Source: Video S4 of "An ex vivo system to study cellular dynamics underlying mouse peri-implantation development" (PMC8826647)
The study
The authors culture mouse embryos around the time of implantation outside the mother. Blastocysts recovered at embryonic day 4.5 have the mural trophectoderm cut away, are embedded in a Matrigel-collagen gel under culture medium (a method called 3D-geec), and can be filmed on an inverted light-sheet microscope.

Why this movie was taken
It is part of testing live imaging of embryos in this culture. The embryo carries Lefty1-mVenus (green), a reporter of Lefty1-expressing cells of the visceral endoderm, and mT, membrane-targeted tdTomato in all cells (gray). Images are 3D renderings made in Imaris. The left side shows green and gray together; the right side appears to show the green channel alone. The printed clock is hours:minutes, apparently counted from the start of culture, and runs from 24:00 to 48:00; images were taken every 20 min. Scale bar 50 µm. Embryo orientation is not labelled.

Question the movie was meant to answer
Where in the embryo are the Lefty1-expressing cells, and do their position and the embryo's form change over this day of culture?

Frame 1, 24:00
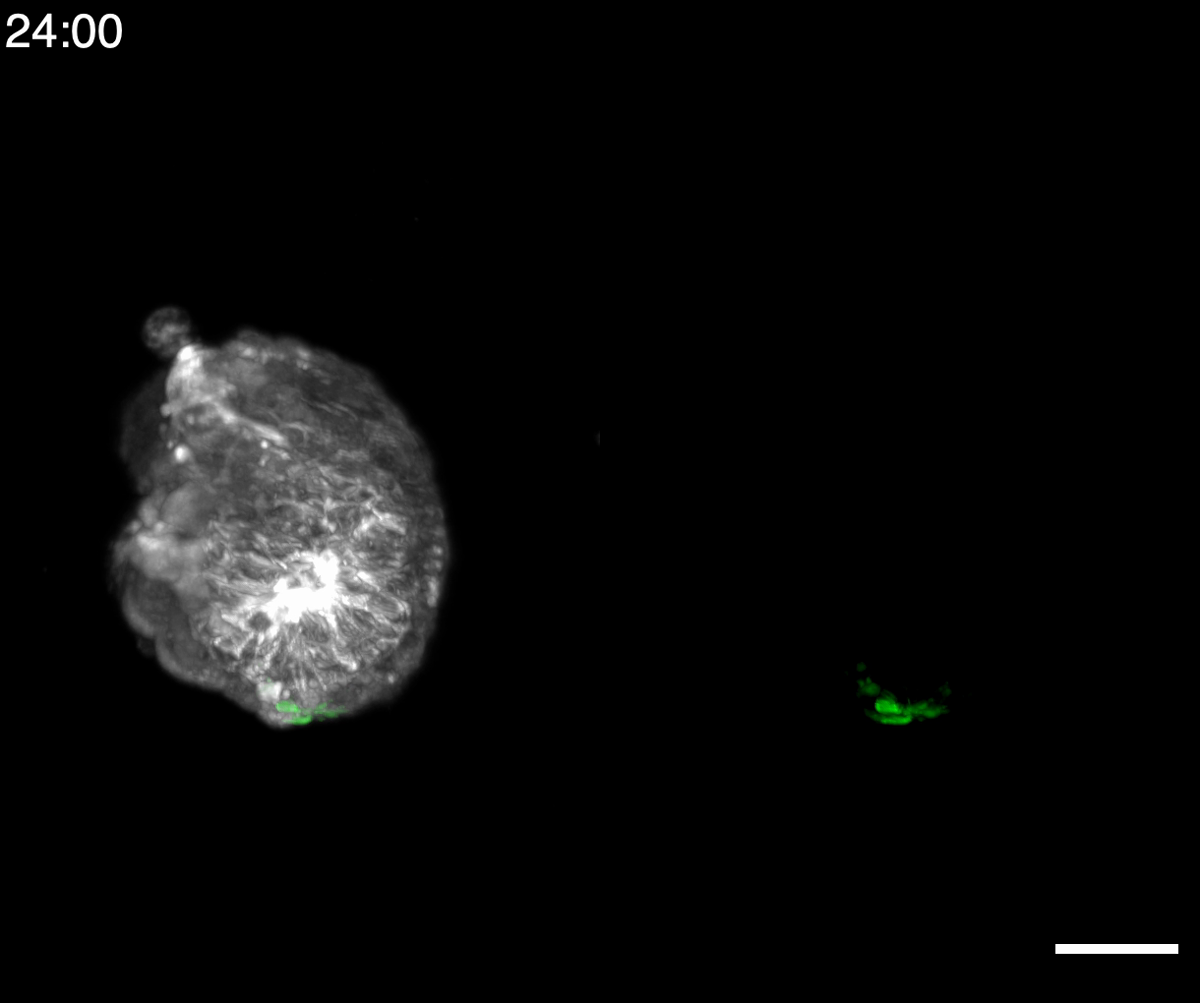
The embryo, cut from its mural trophectoderm a day earlier, is building an egg cylinder: an inner epiblast that will form the body, an outer visceral endoderm, and polar trophectoderm that gives rise to extra-embryonic ectoderm. In mouse embryos, epiblast cells polarise against basement membrane, gather into a rosette and open a lumen at their shared apical centre. Nodal from the epiblast helps induce distal visceral endoderm, which secretes the Nodal antagonists Lefty1 and Cer1. These cells later move to one side, helping to set the anterior. The film asks whether this patterning and growth proceed outside the uterus.

The epiblast already looks polarised: its elongated cells radiate from a centre of intense membrane tdTomato, probably crowded apical membranes with a lumen absent or just opening, though projection through the depth could hide a small cavity. A paler layer, presumably visceral endoderm, wraps it. Lefty1-mVenus marks only a few flattened cells in that layer, in a shallow cup over the end of the epiblast. I take this end as distal and the opposite, less ordered tissue as extra-embryonic, so the embryo probably already has a distal visceral endoderm-like patch. One frame cannot show whether these cells will migrate.

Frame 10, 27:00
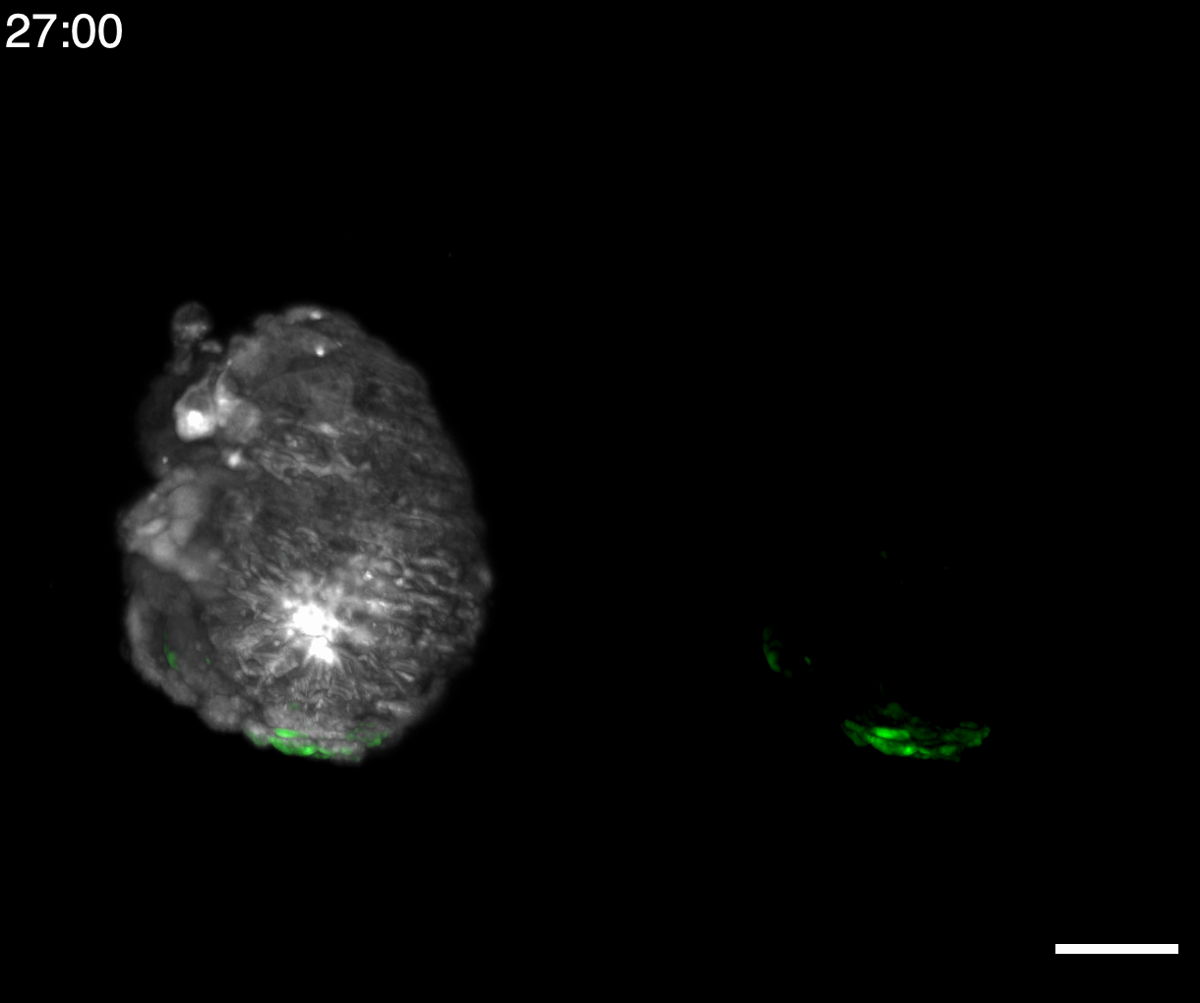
The embryo keeps growing and lengthening outside the uterus, from roughly 160 to 185 µm along its presumed proximal-distal axis. Most of the added length lies between the epiblast centre and the presumed extra-embryonic end, while the centre-to-distal-tip distance barely changes. This suggests proximal tissue expansion, although tilting or a shift in the bright centre could contribute.

The Lefty1-mVenus patch widens steadily from about 40 to 60 µm yet stays over the distal tip, so it is spreading in place, not moving to one side. More visceral endoderm cells have probably switched the reporter on, perhaps under epiblast Nodal signalling, though flattening or division of labelled cells could also widen it. A separate, weaker Lefty1 spot appears on one flank, brightens briefly and then persists dimly. Nothing visibly links it to the patch, so local expression or rotation into view seems likelier than migration.

Epiblast cells remain radially arranged around apical-like, membrane-rich foci, and no clear lumen is resolved.

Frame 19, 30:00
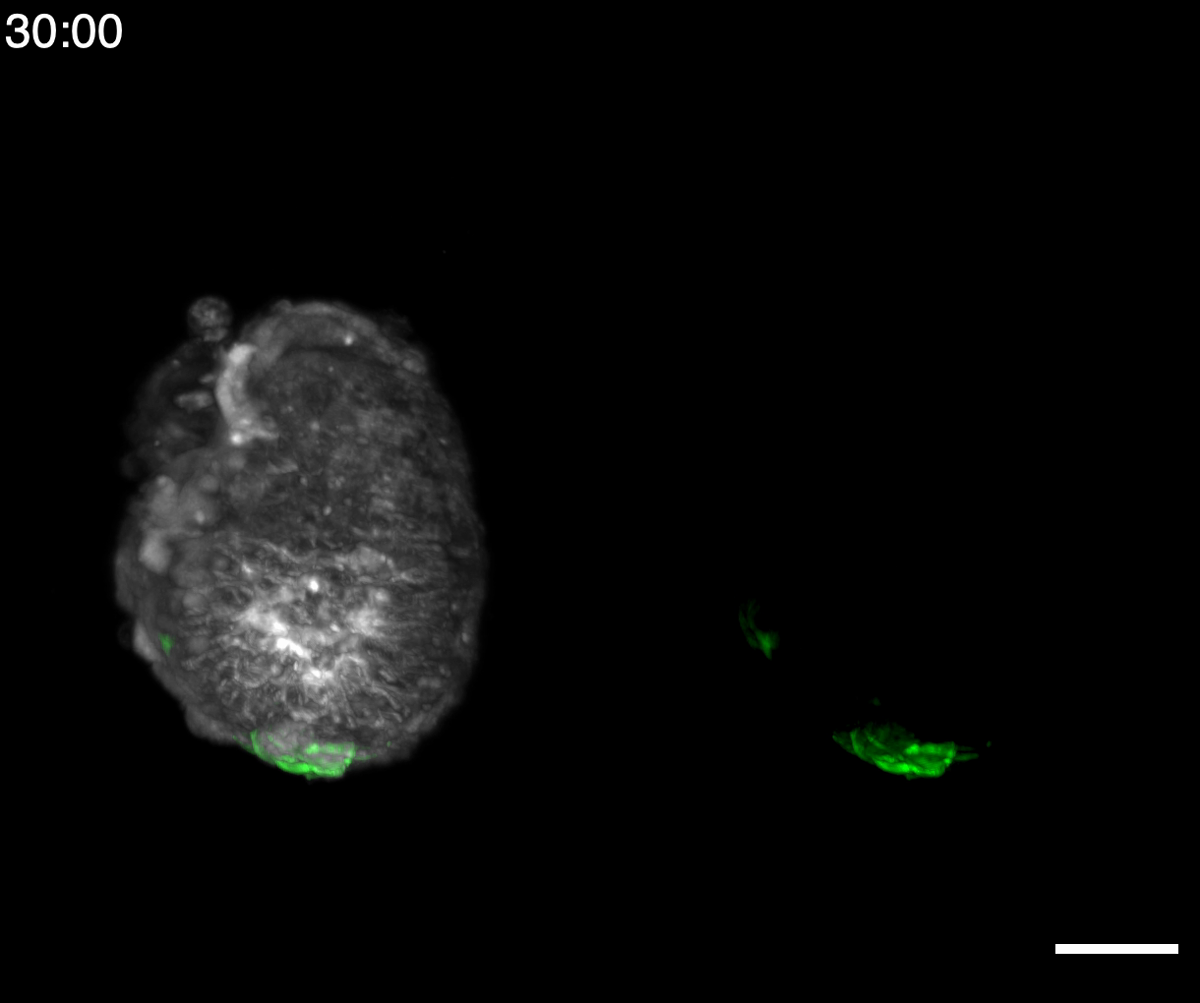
The epiblast is reorganising its apical centre, probably moving from a rosette toward a lumen. Its single tdTomato-rich focus splits into several by 27:20, and by 28:40 these form a loose ring around a dimmer middle, with elongated cells still radiating outward. A companion embryo of the same study, filmed in section, goes from a rosette at 24:00 to a cup around a cavity by about 28:00, so the timing fits. No clean dark cavity is resolved here, though, so small spaces between apical patches or a changed view through the depth remain possible. The epiblast now stands out more sharply from the presumed extra-embryonic tissue.

Net growth slows: the embryo lengthens only from about 185 to 195 µm without widening, and its indented flank becomes smoother.

The Lefty1-mVenus patch stops widening and becomes more compact, its main part about 50 µm across, yet its signal rises by roughly 70%. Cells already labelled are therefore probably raising expression or accumulating the reporter. The patch stays over the distal tip, so the labelled visceral endoderm shows no clear directional migration yet. The separate flank spot persists and ends about 12 µm farther from the tip, more than overall lengthening would give, so flank endoderm may be shifting proximally.

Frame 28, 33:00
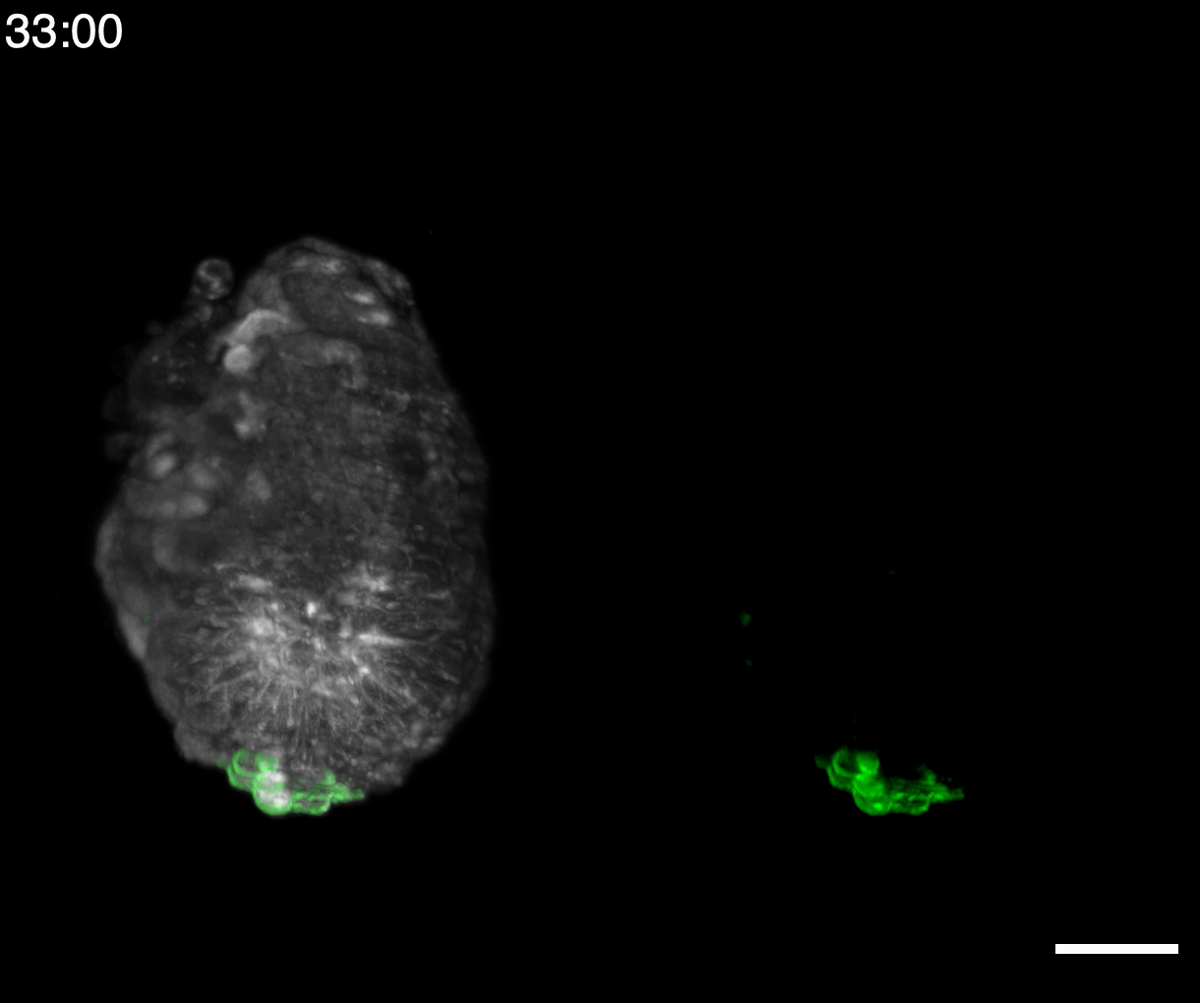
The embryo resumes rapid growth, lengthening from about 195 to 235 µm while widening by only about 10 µm. Most of the added length is again proximal to the epiblast centre, and the presumed extra-embryonic end tapers, consistent with outgrowth of polar trophectoderm-derived tissue and its visceral endoderm cover. Proliferation probably drives most of this, though a brief swelling of the proximal cap near 32:20 suggests that fluid or tilting adds some length.

The Lefty1-mVenus cells change shape and begin to drift. Their smooth, flat cup becomes uneven by about 32:00, and by 33:00 several cells bulge as rounded outlines at the distal tip. Distal visceral endoderm cells are known to thicken, but mitotic rounding or extrusion could look similar. The patch's centre ends about 10 µm nearer the flank that carries the separate spot, a small shift that a slight turn could still explain. That spot dims strongly while moving from about 57 to 82 µm above the distal tip, so flank endoderm ahead of the patch is probably being carried or migrating proximally.

Epiblast apical membranes keep remodelling between arcs and separate foci, around at most a small dim centre; sustained lumen opening remains unproven in this projection.

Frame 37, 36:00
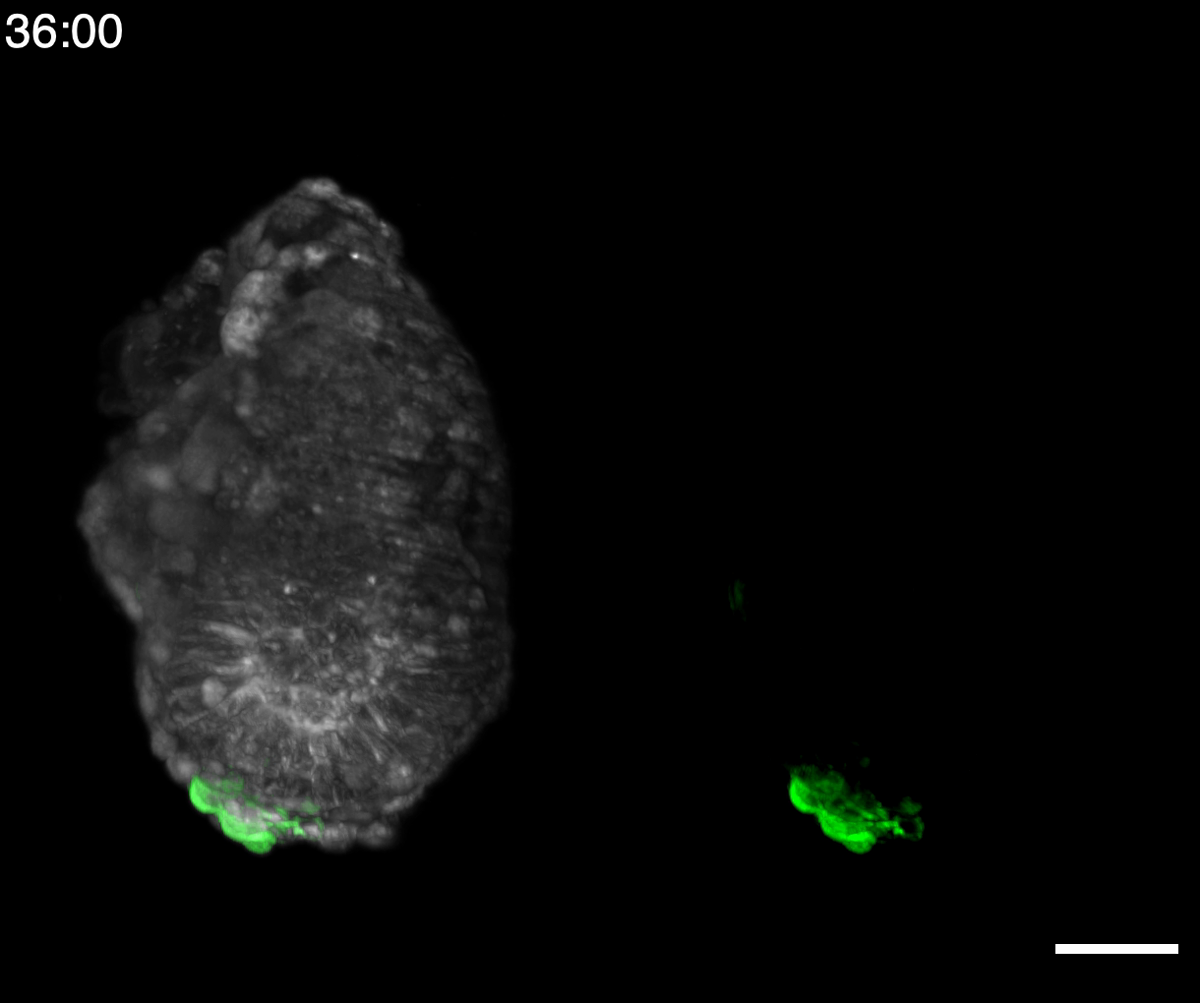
The Lefty1-mVenus cells are now clearly off-centre, which would fit the start of distal-to-anterior visceral endoderm movement. Since 33:00 the patch has shifted about 13 µm further from the embryo's midline, gradually and then most clearly after 35:20, toward the flank where it had begun to drift. Unlabelled visceral endoderm now covers the other side of the distal tip. The cells on the advancing side are brightest, while the trailing part is thin and patchy, so active migration is plausible. Rotation or reporter loss at the trailing edge could contribute, and the side cannot yet be called anterior. Several labelled cells have bulged for hours without leaving the layer, making brief mitotic rounding or extrusion less likely explanations.

The embryo lengthens from about 235 to 275 µm, again mostly proximally, but not steadily. Dark, blister-like spaces swell in the proximal cap by 34:00-34:20, then the cap flattens within one 20 min step and the embryo shortens by about 14 µm before growing again. Fluid-filled spaces that fill and empty would explain so fast a change, which cell division could not.

Epiblast apical membranes end as a broader arc around a dimmer, speckled centre, strengthening the case for lumen opening, though no clear cavity is resolved.

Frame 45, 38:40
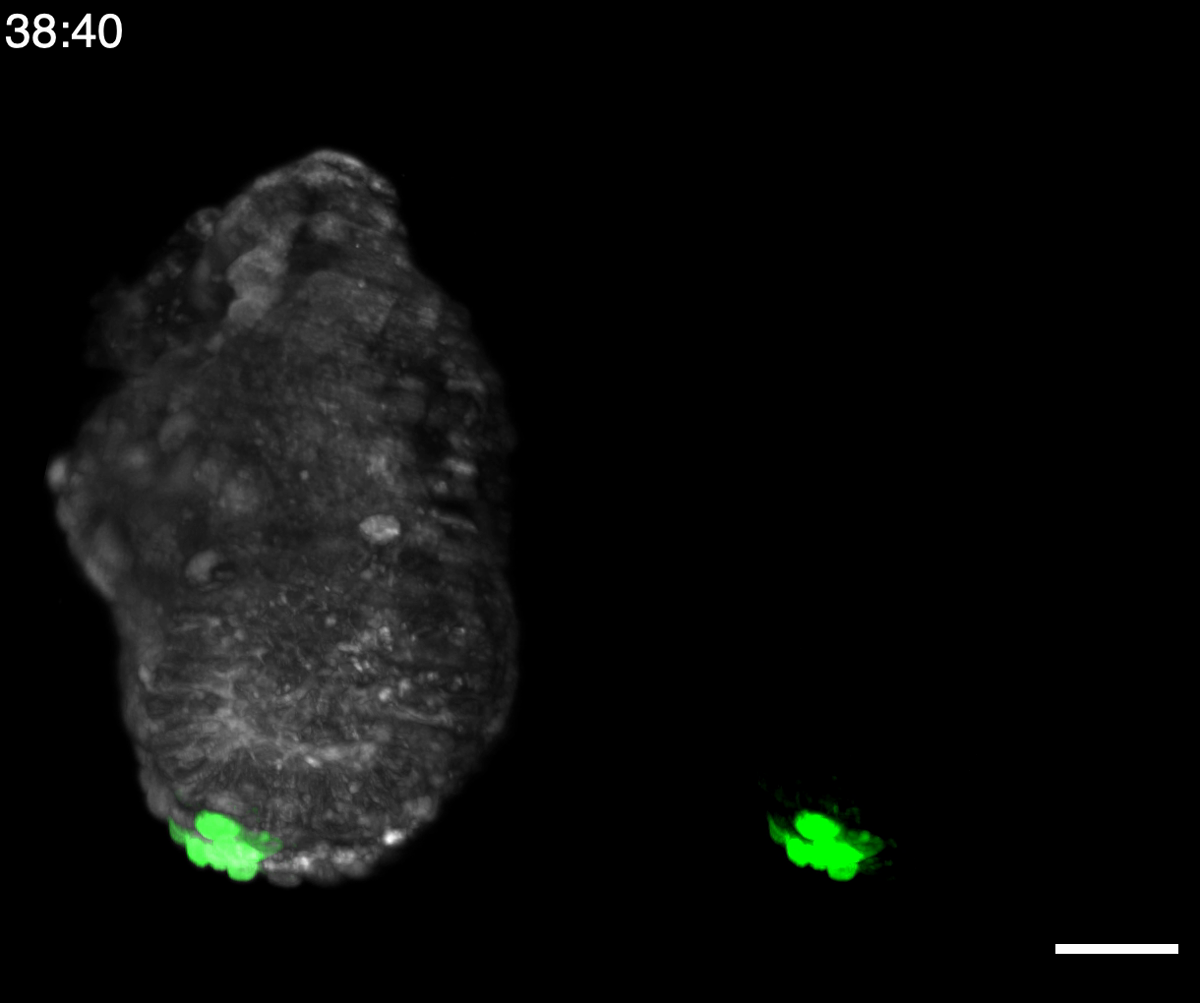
The embryo's proximal cap collapses again and its epiblast then takes a cup-like shape. Dark spaces in the cap vanish between 36:20 and 36:40, and the embryo shortens abruptly from about 283 to 264 µm, recovers by 37:20 and reaches about 300 µm, with its proximal flank bulging. Release and refilling of a fluid-filled space fits this better than a pause in growth.

The rounded apical arc of the epiblast loses order from about 36:40 to 37:40, then tdTomato-rich membranes reappear by 38:20 as a flatter band about 55 µm across. Elongated cells span from this band toward the distal visceral endoderm and from both sides, leaving a speckled, dimmer region proximally. A broad apical surface facing a young pro-amniotic cavity would fit, but a slight turn could flatten the arc too, and the cavity itself remains unresolved.

The Lefty1-mVenus cells consolidate off-centre without advancing further up the flank. The thin trailing part, still visible as cell outlines at 37:40, largely disappears, while the main cluster becomes more compact and the total reporter signal rises by about 45%. Trailing cells may have joined the cluster or lost reporter; movement toward the presumptive anterior has at least paused. The flank spot, by then about 110 µm above the tip, vanishes after 36:20.

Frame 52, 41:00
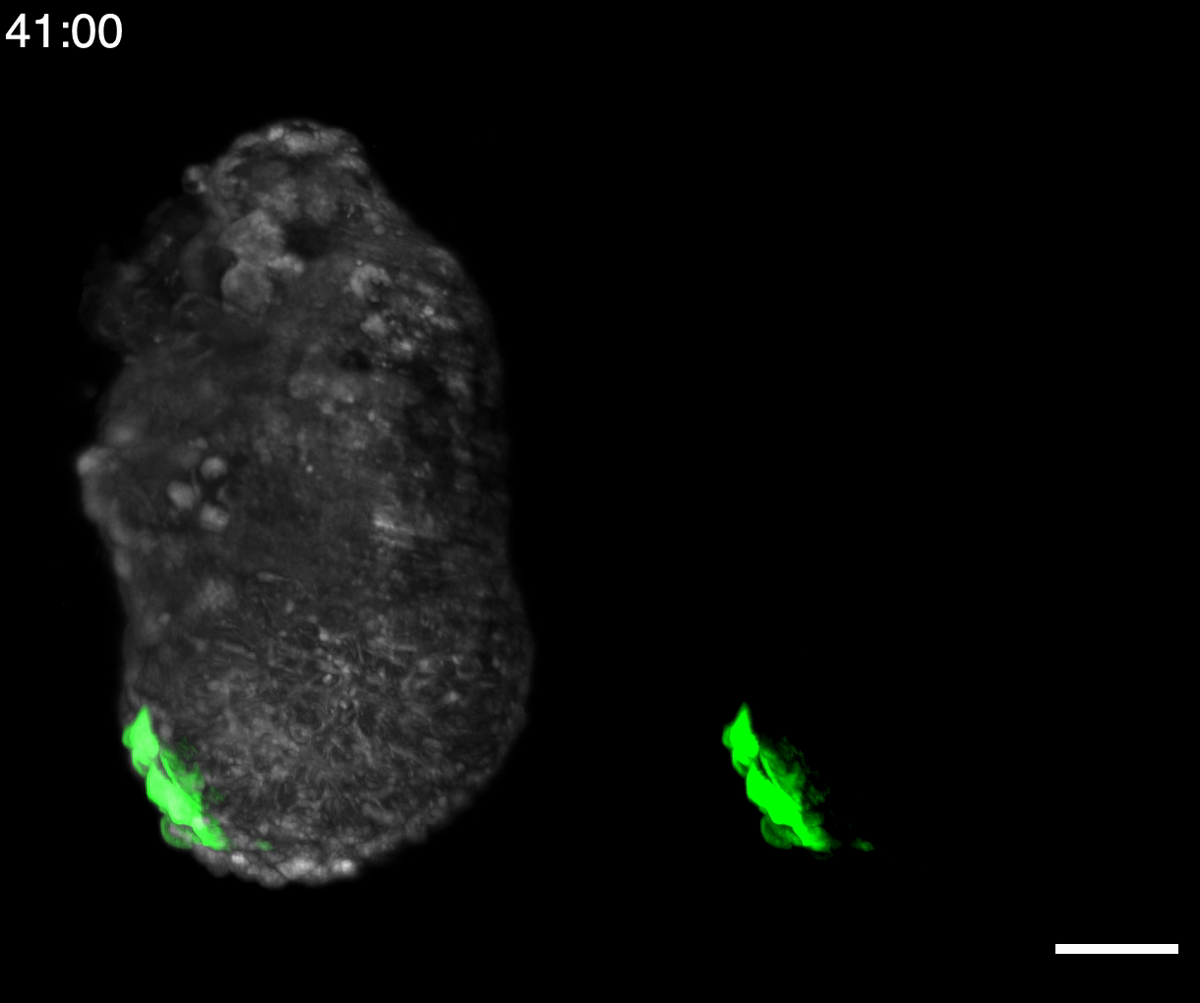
The Lefty1-mVenus visceral endoderm is now climbing the flank, ending the earlier pause and strongly supporting distal-to-anterior migration. Its leading edge moves about 45 µm proximally, slowly at first and faster after 40:00, while the tip beneath it stays at the same level and the embryo lengthens only from about 300 to 312 µm. A tdTomato-bright cell higher on the same flank rises only about 5 µm, so the labelled front closes on it from about 137 to 99 µm. Neither growth nor a tilt of the whole flank can explain that.

The compact cluster becomes a band about 70 µm long. Its rear advances less than its front, leaving a small labelled remnant nearer the tip, as unlabelled visceral endoderm covers the distal end. A pointed cell leads at 41:00, resembling the projections that migrating anterior visceral endoderm extends in other mouse embryos (PMC4216468). The cells remain together, suggesting collective movement, probably toward the future anterior.

The epiblast's apical band is still cup-like at 39:00-39:40, breaks up by 40:20, and a fine membrane mesh replaces the radial pattern. The flank bulge also recedes, so the embryo may have turned slightly about its long axis; the lumen remains unresolved.

